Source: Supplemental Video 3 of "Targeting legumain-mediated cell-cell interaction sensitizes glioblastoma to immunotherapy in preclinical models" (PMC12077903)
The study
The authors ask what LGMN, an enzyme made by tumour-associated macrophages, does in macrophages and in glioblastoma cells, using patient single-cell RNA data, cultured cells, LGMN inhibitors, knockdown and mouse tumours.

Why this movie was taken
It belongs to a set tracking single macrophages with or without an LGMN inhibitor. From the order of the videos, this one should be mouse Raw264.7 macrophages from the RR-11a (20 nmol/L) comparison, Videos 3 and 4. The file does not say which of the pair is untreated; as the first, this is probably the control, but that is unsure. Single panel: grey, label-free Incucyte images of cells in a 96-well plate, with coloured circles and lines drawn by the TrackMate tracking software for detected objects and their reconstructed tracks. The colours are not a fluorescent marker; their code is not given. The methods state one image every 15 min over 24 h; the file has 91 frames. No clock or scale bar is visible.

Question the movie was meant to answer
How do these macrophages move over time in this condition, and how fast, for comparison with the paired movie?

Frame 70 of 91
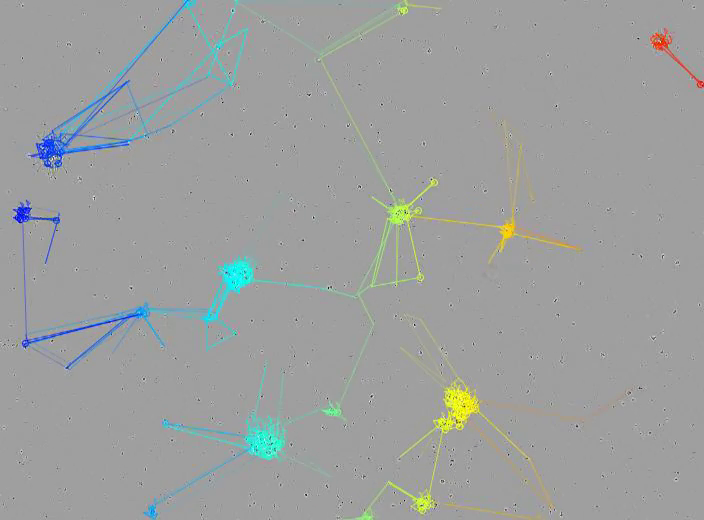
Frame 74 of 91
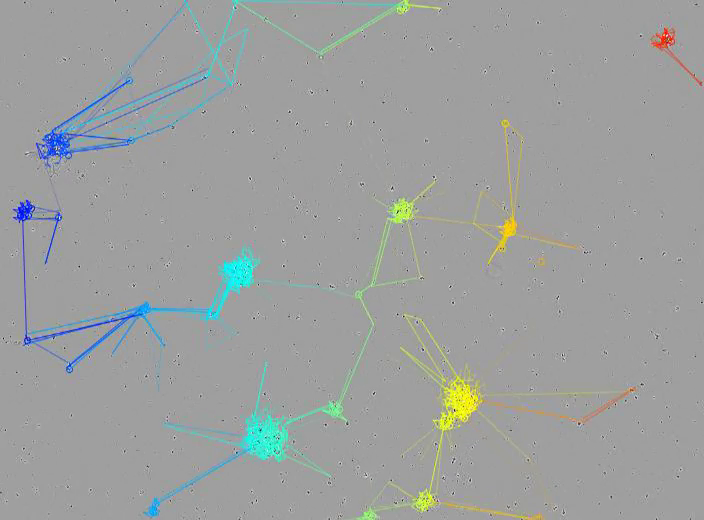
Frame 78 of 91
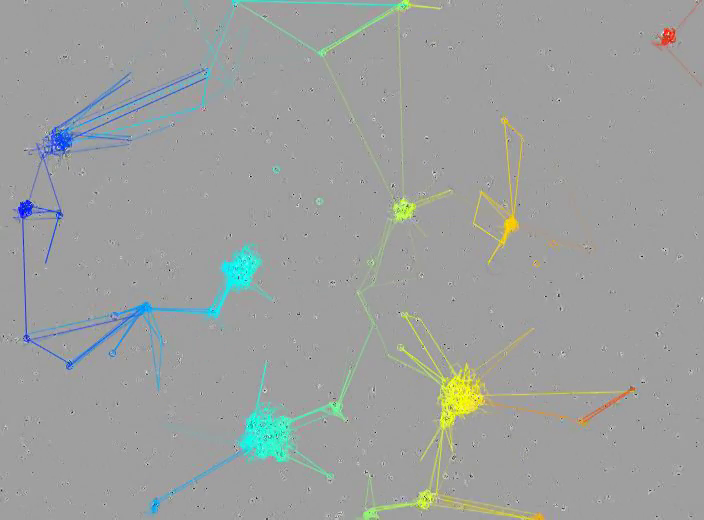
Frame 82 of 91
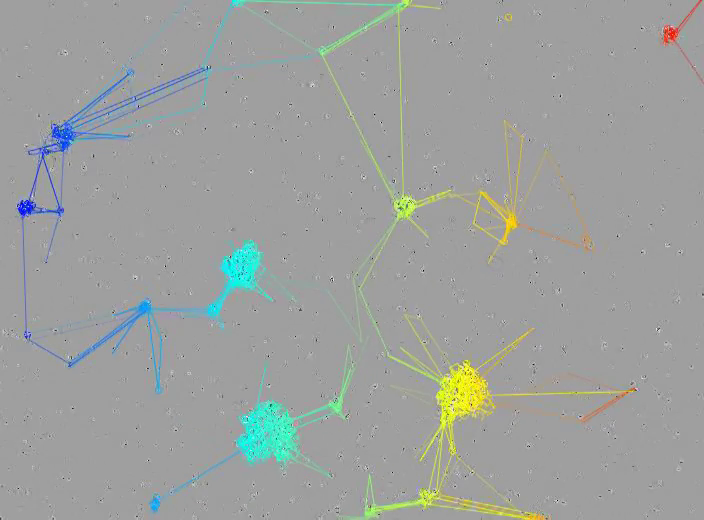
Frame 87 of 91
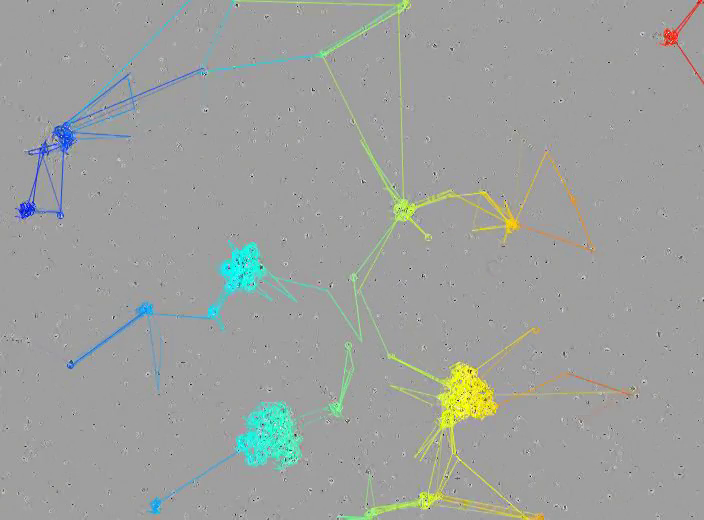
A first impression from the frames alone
Three macrophage groups expand in the same late window while other sites stay small. Seen: the tracked areas of the lower-middle and lower-right groups change modestly until about frame 65. They then widen steadily to about frame 85, and the left-central group follows more weakly. The upper-central cluster and the isolated right-hand cells keep their size under the same imaging, so a field-wide change in detection or focus cannot be the whole cause. Inference: the area grows too fast in the lower-middle group for doubling alone, so flattening or loosening of contacts probably adds to cell division. Only groups expand, which raises the possibility of a local density-dependent or autocrine switch, such as conditioning by neighbours. Overlay persistence and more detections per cell could exaggerate the gain.

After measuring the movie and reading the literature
Macrophage clumps in five wells widen late
In five films of cultured macrophages, 20 of 37 measured sites, mostly the larger clumps, widen late and 19 of those 20 speed up, but the start time does not depend on clump size and the overlay drawn on the films hides whether cells divide, flatten or are only detected better.

No test here can separate cell division from flattening or better detection: the cells lie under tracking circles, and no raw image, clock or nuclear label is available. What follows is about tracked area.

The three named clumps do widen late. The lower-middle gains 3.4-fold between frames 54-59 and 84-90, the lower-right 2.4-fold and the left-central 1.8-fold. The contrast with other sites is weaker than reported. Five of nine sites in this movie grow by the same measure, two of them small and line-crossed, while the upper-left group, larger than the lower-middle one, shrinks.

The overlay inflates the gain. Circles have a fixed size, so area is nearly a detection count. A stage jump at frames 72-73 smears the trails by a median 1.33-fold in sites that do not grow. Background specks multiply and darken through the movie. With frames 60-83 left out, 19 of 20 growing sites still grow faster late than early, so smear is not the whole cause.

The other four movies opened show the same: 20 of 37 sites grow late, and whole-field area bends at frames 54-64 in all five. Shared horizontal scan steps suggest one plate and run (correlation 0.65-0.92), although this falls to 0.26-0.80 without the largest steps, and vertical steps hardly correlate. Single clumps bend anywhere from frame 16 to 70, half of them within 53-64, so synchrony is loose.

Is it a switch set by local density? Size matters for whether a site grows: 15 of 20 large sites against 5 of 17 small ones. It does not predict when (rho 0.08, n=20) or, among growing sites, how much (rho 0.03). A size threshold would make large clumps bend first. Living colonies against dead or idle cells explains the size link more simply. I therefore favour division plus late flattening or better detection on a loosely shared clock. At the stated interval the late doubling of 4-6 h is too fast for division alone, which supports that part of the reader's inference; the cause is untested.

The paper uses these movies for speed only (Supplemental Figure 1H, Figure 2B). Its growth curves are smooth and slow down (Supplemental Figure 2D), which counts against an intrinsic late acceleration. Colony-linked proliferation is already known in THP-1 macrophages (PMC10036771). What remains is a modest time-course observation and a caution that late clump tracks carry jitter and spot-swapping.

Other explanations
1. Local density or neighbour-conditioning switch (about 15%). For: sites >= 800 px2 gain in 15 of 20 cases, smaller ones in 5 of 17; late gain against size Spearman 0.51, p=0.004, 30 sites. Against: among the 20 gaining sites, bend time is unrelated to size (rho 0.08, p=0.74) and so is amount gained (rho 0.03, p=0.91), where a size threshold predicts earlier bends in larger clumps; 5 of 20 large sites do not pass the gain cut-off. Size may only mark colonies that are alive and dividing. Not excluded: size as a condition for growing, with a well-wide cue.
2. Imaging or tracking alone: focus, contrast, spot-splitting, jitter smear (about 20%). For: area follows detection count; specks increase field-wide; smear is 1.33x in flat sites; part of each gain is certainly this. Against: gain persists outside the smear window in 19 of 20; 17 of 37 sites in the same fields miss the cut-off; specks rise without a step.
3. Frame interval longer than stated or lengthened late, leaving division only (about 10%). For: no clock in the file; rates too fast at 15 min. Against: background frame-to-frame correlation has no step near f60 (weak because specks are mostly fixed).
4. LGMN-dependent effect: no evidence; the widening is in all 5 movies including both of each inhibitor pair, but n is one well per condition.

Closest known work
Nearest: PMC10036771 (opened in passages). THP-1 macrophages grow as colonies; cells near neighbours, and denser cultures, incorporate more EdU, and at the lowest density proliferation is low whatever the neighbour distance. Same: larger or crowded macrophage groups grow more. Differs: human THP-1, fixed endpoint. What is left as new: only the time course, a late acceleration in RAW264.7 clumps at a time unrelated to clump size. 
PMC7018708 (opened in passages): density history of RAW264.7 and BMM sets LPS-induced TNF response; readout differs. 
PMC5995401 (opened): RAW264.7 passage stability; no doubling time in the passages returned. 
PMC8923455 (abstract only): model of autocrine Allee effects in cancer cells.

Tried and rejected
Jitter smear as whole cause: rejected by the bound and by dropping f60-83, but kept as a partial cause. Late interval change: no step in background correlation, weak test. Dark cell centres as an overlay-free count: masked by the overlay. Ring count: biased on synthetic rings. Size threshold setting the onset: no size-timing link, n=20. Exact synchrony: bends of single sites range f16-f70, so my first wording was too strong. My first statement that a local switch 'does not' fit was then untested per clump; it is tested now. Literature searches for RAW264.7 clump spreading found nothing close.

